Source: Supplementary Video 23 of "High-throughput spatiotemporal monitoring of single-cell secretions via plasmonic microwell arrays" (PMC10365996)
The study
The authors place single living cells in open-top PDMS microwells on a gold film with nanoholes, coated to capture secreted antibody (IgG). Transmitted near-infrared light gives label-free images of each cell and, after separate processing, maps of what it secretes.

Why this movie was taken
It is the optical time-lapse of one human antibody-secreting cell (ASC) from the first healthy donor. Blood mononuclear cells were stimulated for 5 days with R848 and interleukin-2, then sorted as CD19-positive, CD27/CD38-high cells. It is a single greyscale panel with no fluorescence; the secretion map is a separate movie. The large ring is the microwell border (stated diameter 200 µm; no scale bar). The yellow line is the cell boundary found by a machine-learning tracking algorithm. The printed clock runs from 0 to 360 min in 37 frames, about 10 min apart.

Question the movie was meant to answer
What do the shape, size and position of this single cell do over the 6 hours in which its secretion is monitored?

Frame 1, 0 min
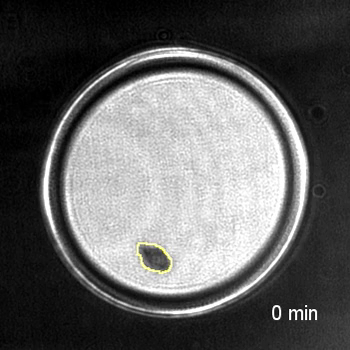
The system is one human antibody-secreting cell, a B cell driven by TLR7/8 agonist R848 and interleukin-2 toward the plasmablast state. From other work, such cells expand their rough endoplasmic reticulum, assemble immunoglobulin there, and release it continuously through the Golgi and constitutive vesicle traffic rather than in triggered bursts. Many plasmablasts are also motile, using actin protrusion at the front and myosin contraction at the rear. Alone in its well, this cell has no neighbours to contact, so changes in its shape or position should mostly reflect its own cytoskeleton, adhesion to the coated gold and health. The experiment follows these over six hours while IgG capture is mapped separately; secretion itself cannot be read here.

At the start, the cell is intact and lies near the well wall without touching it. It is already asymmetric: a blunt, rounded body narrows to a pointed corner facing away from the nearest wall. By the stated well diameter it spans roughly 30 by 18 µm, large for a rounded plasmablast, so it is probably flattened or extended on the surface, though diffraction and the traced outline may enlarge it. The taper could be a protrusion or a trailing uropod; one frame cannot distinguish them or establish migration.

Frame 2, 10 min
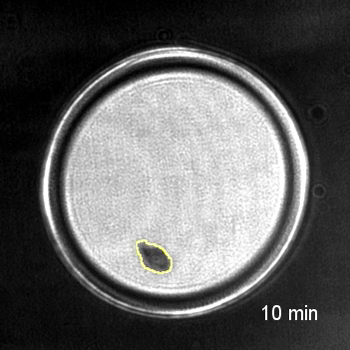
The cell is holding its place while subtly remodelling its pointed end. The blunt body stays where it was, but the taper facing away from the nearest wall reaches about 2 µm farther and narrows into a more distinct beak. A tail stretched by migration would need the body to move away from it; here the body stays put, which slightly favours a small protrusion, probably pushed out by actin polymerisation. The gain is close to the precision of the traced outline, so it needs confirmation in later frames.

There is no net migration in these 10 minutes. Motile lymphocytes in other settings move several micrometres per minute, so this cell is probably held by adhesion to the coated gold or is not cycling protrusion and contraction productively, although brief excursions between frames would be missed. The body keeps its size and darkness with no blebbing or shrinkage, giving no sign of death.

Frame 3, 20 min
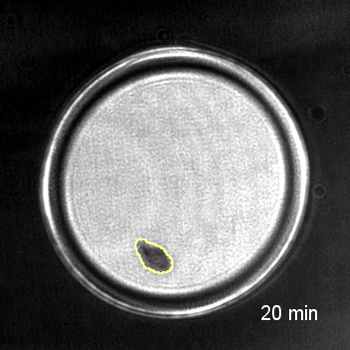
The cell keeps pushing out its beak while the body stays anchored. The tip facing away from the nearest wall gains roughly another 1 µm, and the beak's interior becomes darker and better defined, so it now looks like a blunt-tipped, cell-filled extension instead of a faint corner. The traced area grows by about 8% in these 10 minutes and about 14% since the start, with more than half of that added at the beak; the opposite end moves by less than 1 µm. The image settles slightly over the same 20 minutes, which could thicken the outline a little all round but would not place most of the gain at one pole.

Growth in two successive intervals makes a tracing error less likely and strengthens the earlier case for a real protrusion. Actin polymerisation is the most likely driver, although delayed flattening of an already attached tip onto the coated gold would look similar. In other lymphocytes, exploratory protrusions often form and retract within minutes; this one has lengthened without pulling the body along, so it is not yet driving migration. The smooth, intact outline still gives no sign of blebbing or death.

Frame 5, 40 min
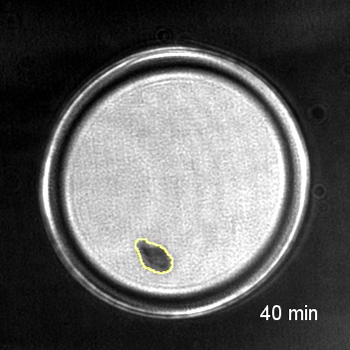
The cell has stopped extending its beak and is now parked and polarised: over these 20 minutes its body, size and darkness change little, and the beak still faces away from the nearest wall. The beak's neck looks slightly more pinched at 40 min, but the outline shifts by no more than about 1 µm, too little to count as remodelling.

The beak grew during the first 20 minutes and has since kept almost the same reach, shape and direction at every time point. Repeated retraction and regrowth to the same form is therefore less likely; a protrusion that grew, attached and then stalled, now held by adhesion or a stable cortical cytoskeleton, fits better than a transient exploratory one. A static outline cannot show whether the cell is metabolically active, but with no swelling, shrinkage or blebbing it gives no sign of death. Secretion does not require movement, so this stillness says nothing about IgG output.

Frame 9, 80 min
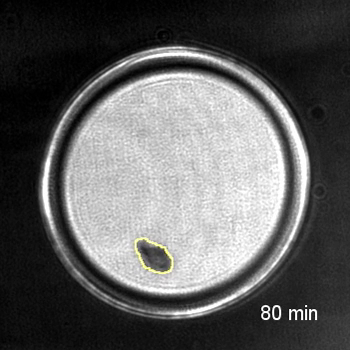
The cell stays anchored and keeps its polarised form for another 40 minutes: position, size and the direction of the beak are unchanged. The beak's neck looks narrower at some time points and fuller at others, with no trend, so the slight pinching noted at 40 min was most likely variation in the traced outline rather than contraction.

What this adds is duration. A weakly attached lymphocyte would tend to round up under cortical tension, so a non-round shape held for over an hour probably needs adhesion to the coated gold, a stiff or stable cortex, or both. Repeated cycles of protrusion and retraction now look unlikely, though fast, small ruffling between frames would be missed. The body has not swollen, shrunk, blebbed or faded, so nothing suggests ongoing apoptosis or lysis. Still, an inert cell could look equally static, so stillness alone does not prove viability, and IgG release cannot be judged here.

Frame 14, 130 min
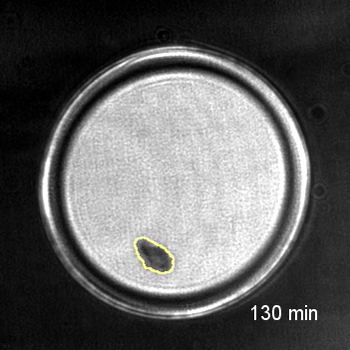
The cell stays anchored and polarised through another 50 minutes, now just over two hours in all, with no net migration and no loss of the beak. It is nevertheless spreading very slowly: its traced area grows about 4–5% in this interval and about 9% since 20 min, more than the 1–2% scatter between neighbouring time points. The gain since 20 min is shared by a broadening beak, the blunt end and the flank facing the well centre. By 130 min the beak merges more smoothly into the body, but its tip reaches no farther. Each local shift is about 1 µm or less, so only the sum is convincing. Slow settling onto the coated gold, with adhesion holding each small advance, would explain it, although a gradual tracing bias is possible.

The cell also shows no rounding up, which a B-lineage cell entering mitosis would be expected to do, so there is no sign of division. The body remains compact and dark, without blebbing or fading, so progressive apoptosis or lysis is still unsupported, although stillness alone cannot establish that the cell is active.

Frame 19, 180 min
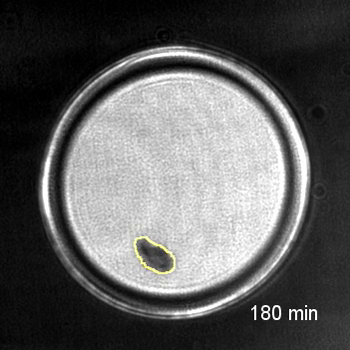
The cell stays anchored and polarised, with no measurable migration or change in darkness over these 50 minutes, halfway through the recording, while its slow spreading continues. The advance is now mostly at the blunt end, which reaches about 1 µm farther. The traced area grows only about 3% in this interval, but about 13% since 20 min, with almost no edge lost. The neck of the beak, which had seemed to smooth into the body, is indented again by 180 min; that detail is within tracing variation and does not undo the larger trend.

Three hours in one orientation fits a stable attachment to the coated gold, with the margin creeping outward but no cycle of protrusion and contraction that would carry the body. Staying put need not mean ill health: in mouse bone marrow many plasma cells are sessile, and those with strong endoplasmic reticulum signal are among the least mobile (PMC11466647). This cell could still be idle, strongly adhered or compromised; its shape cannot separate these. The outline shows no blebbing, shrinkage, mitotic rounding or division. For the parallel secretion measurement, the useful point is that the IgG source has remained essentially fixed in the well.

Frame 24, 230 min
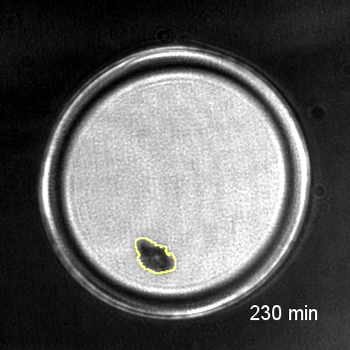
The cell abruptly remodels its body while staying anchored, the first change that builds over successive time points. At about 200 min its slow spreading briefly reverses: the edge draws in by about 1–2 µm at the blunt end and the flank facing the well centre, the beak narrows and pales, and the traced area drops about 5%. By 230 min that area is regained, much of it where the flank facing the wall bulges outward, so the body is broader around a narrower beak. Beside the blunt end, a step in the centre-facing flank has sharpened into a notch 2–3 µm deep. Part of that depth comes from the shoulder beside it bulging out. Beyond the notch, the blunt end forms a paler margin outside the dense body.

Over the same period the body becomes about a fifth darker relative to the well, mostly between 200 and 220 min, and a paler spot appears near its middle; the surrounding well does not change. The cell is probably growing thicker or denser. Brief actomyosin contraction that draws material from the beak into the body, leaving thinner attached margins, would explain both changes. Early injury or apoptotic condensation could also darken it. There is no blebbing, lasting shrinkage or fragmentation, so death cannot be claimed.

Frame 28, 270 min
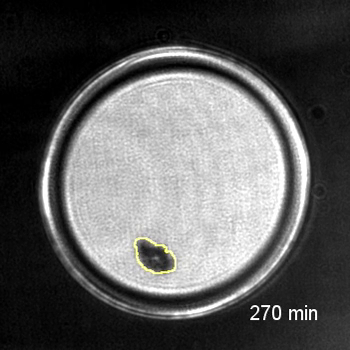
The cell's rapid remodelling has ended and it largely holds its new form, still anchored, with the beak and blunt end in the same places. The notch on the flank facing the well centre is present at every time point but shows no steady deepening: it is shallow at 250 min, clear again at 260 min and only a narrow nick at 270 min, changes close to tracing precision. The opposite flank, slightly ragged at 230 min, is smoother from 240 min on. Slow spreading has resumed, with the traced area about 3% larger and almost no edge lost.

If actomyosin pulled material inward earlier, that contraction has therefore stalled or partly relaxed. The body stays dark, so the thicker or denser state probably persists. The pale central spot meanwhile becomes brighter and better defined, so something inside or on top of the cell is still changing: a domed cell focusing light, or a vacuole or other internal structure. In the same study's apoptotic cell, a round body becomes a cluster of bright lobes within about 40 minutes. Nothing like that occurs here, which weakens the apoptotic reading without proving the cell healthy.

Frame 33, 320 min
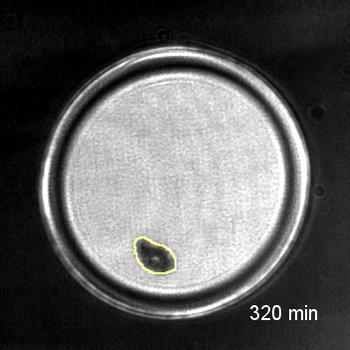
The cell fills in its indented flank and returns to a smoother contour while staying anchored, with both ends in nearly the same places. The notch facing the well centre is still clear at 280 min, shrinks to small irregularities from 290 to 310 min, and is gone by 320 min. The edge there advances by only about 1–2 µm, but no edge is lost elsewhere and the traced area grows another 2%, so this repair is part of continued slow spreading.

The new edge is paler than the body behind it: the dense body keeps its border, and a thin margin extends past it, continuous with the pale margin at the blunt end. That favours gentle actin-driven protrusion of a thin sheet over simple rebound of the whole flank, although relaxation of the cortex may have allowed it, and part of the notch may have been the tracing following a faint edge. A dent that refills fits poorly with progressive apoptotic collapse, and there is still no blebbing or fragmentation. The body stays dark and the pale central spot continues to brighten, so the change in its thickness or optical density has not reversed along with the outline.

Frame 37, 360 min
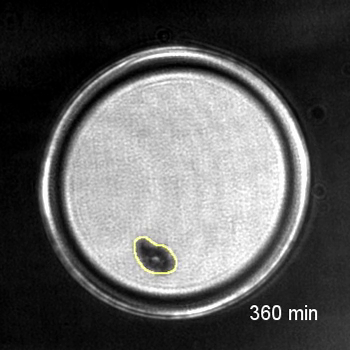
The cell keeps its recovered, smooth contour and stays anchored through the last 40 minutes, while its margin still creeps outward. The notch facing the well centre does not return at any time point, leaving only the shallow neck at the base of the beak. The blunt end becomes rounder and about 1 µm longer and the beak slightly broader; the traced area grows about 4% with no edge lost. This fits stable adhesion with slow spreading better than repeated contraction. The body remains dark with its pale central spot, both now steady, so whatever altered its thickness or optical density has probably persisted.

Over six hours, then, the cell neither migrates nor divides. It spreads to an area roughly 40% larger than at the start, interrupted by one brief drawing-in and local reshaping, from about 200 to 320 min. The absence of blebbing, fragmentation or collapse argues against completed apoptosis, but does not prove viability. Because the cell stays put, shifts in the IgG map would be hard to blame on migration, although its advancing edge could alter the signal right beside it; whether output changed with the reshaping needs that separate record.

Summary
The system is one R848/IL-2-driven antibody-secreting cell, isolated on antibody-capturing gold. From other work, such cells secrete IgG without needing to move, and use actin, myosin and adhesion to set their shape. This cell stays attached and polarised for six hours while slowly spreading. From 0 to 20 min it pushes out a beak, which then stops lengthening. From 20 to 180 min its margin creeps outward, increasingly at the blunt end. At about 200 min the edge briefly draws in. Between 200 and 220 min the body darkens by about a fifth and a pale central spot appears. The flank facing the well centre carries a notch, sharp by 230 min, still clear at 280 min and gone by 320 min, when a thin, paler margin has filled it. Spreading continues to 360 min; the dark body and spot persist. Probably a brief contraction gathers material into the body, after which thin margins extend again. The cell neither divides nor shows blebbing or fragmentation.

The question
The cell keeps its position, spreads and reshapes one flank reversibly. Its centre shifts by only about 1 µm from 0 to 360 min. Its beak extends about 3–4 µm, nearly all by 20 min, and its blunt end about 3–4 µm, gradually. It becomes roughly 20% longer and nearly as much wider, so its projected area grows about 40% (0, 20, 180 and 360 min), apart from a dip of about 5% at 200 min. Its tapered form becomes a notched one (230 to 280 min), then a smooth, beaked oval (320 to 360 min). The movie answers position, overall shape and relative size clearly; absolute size is approximate because the well edge is broad and the outline is traced in steps of about 1.5 µm, and height is unseen. It does not show viability, volume or secretion.

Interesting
1. The cell spreads at both ends without migrating. Integrins or surface antibody bound by the coating could hold each advance; in mouse B cells, receptor engagement on a surface drives actin-based spreading followed by contraction (PMC10715734). I am confident of the growth, but not its cause. Interference reflection imaging, integrin blockade and a coating without capture antibody would test it.

2. The cell draws in at about 200 min, and one flank is notched and refilled over about two hours. This could be actomyosin contraction followed by protrusion of a thin margin, although tracing may exaggerate the dent. Confidence is moderate for the event and low for the mechanism. F-actin and myosin reporters, with a myosin inhibitor, would test it.

3. The body darkens within about 20 minutes and stays dark after the notch closes, while its pale central spot brightens until about 320 min. The second donor's cell, filmed the same way, also develops pale spots from about 140 min but does not darken, so the two features may have separate causes. The cell could be thicker or denser, reorganising its organelles, or under stress; the spot may be focused light or a vacuole. In the companion map, signal around this cell rises to about 210 min, is lower or flat from 220 to 310 min and then rises again. That suggests it keeps secreting, and any link to the reshaping is tentative because an advancing edge could also change the map. Quantitative phase imaging, nuclear and ER dyes, and annexin V with a caspase reporter would separate these.

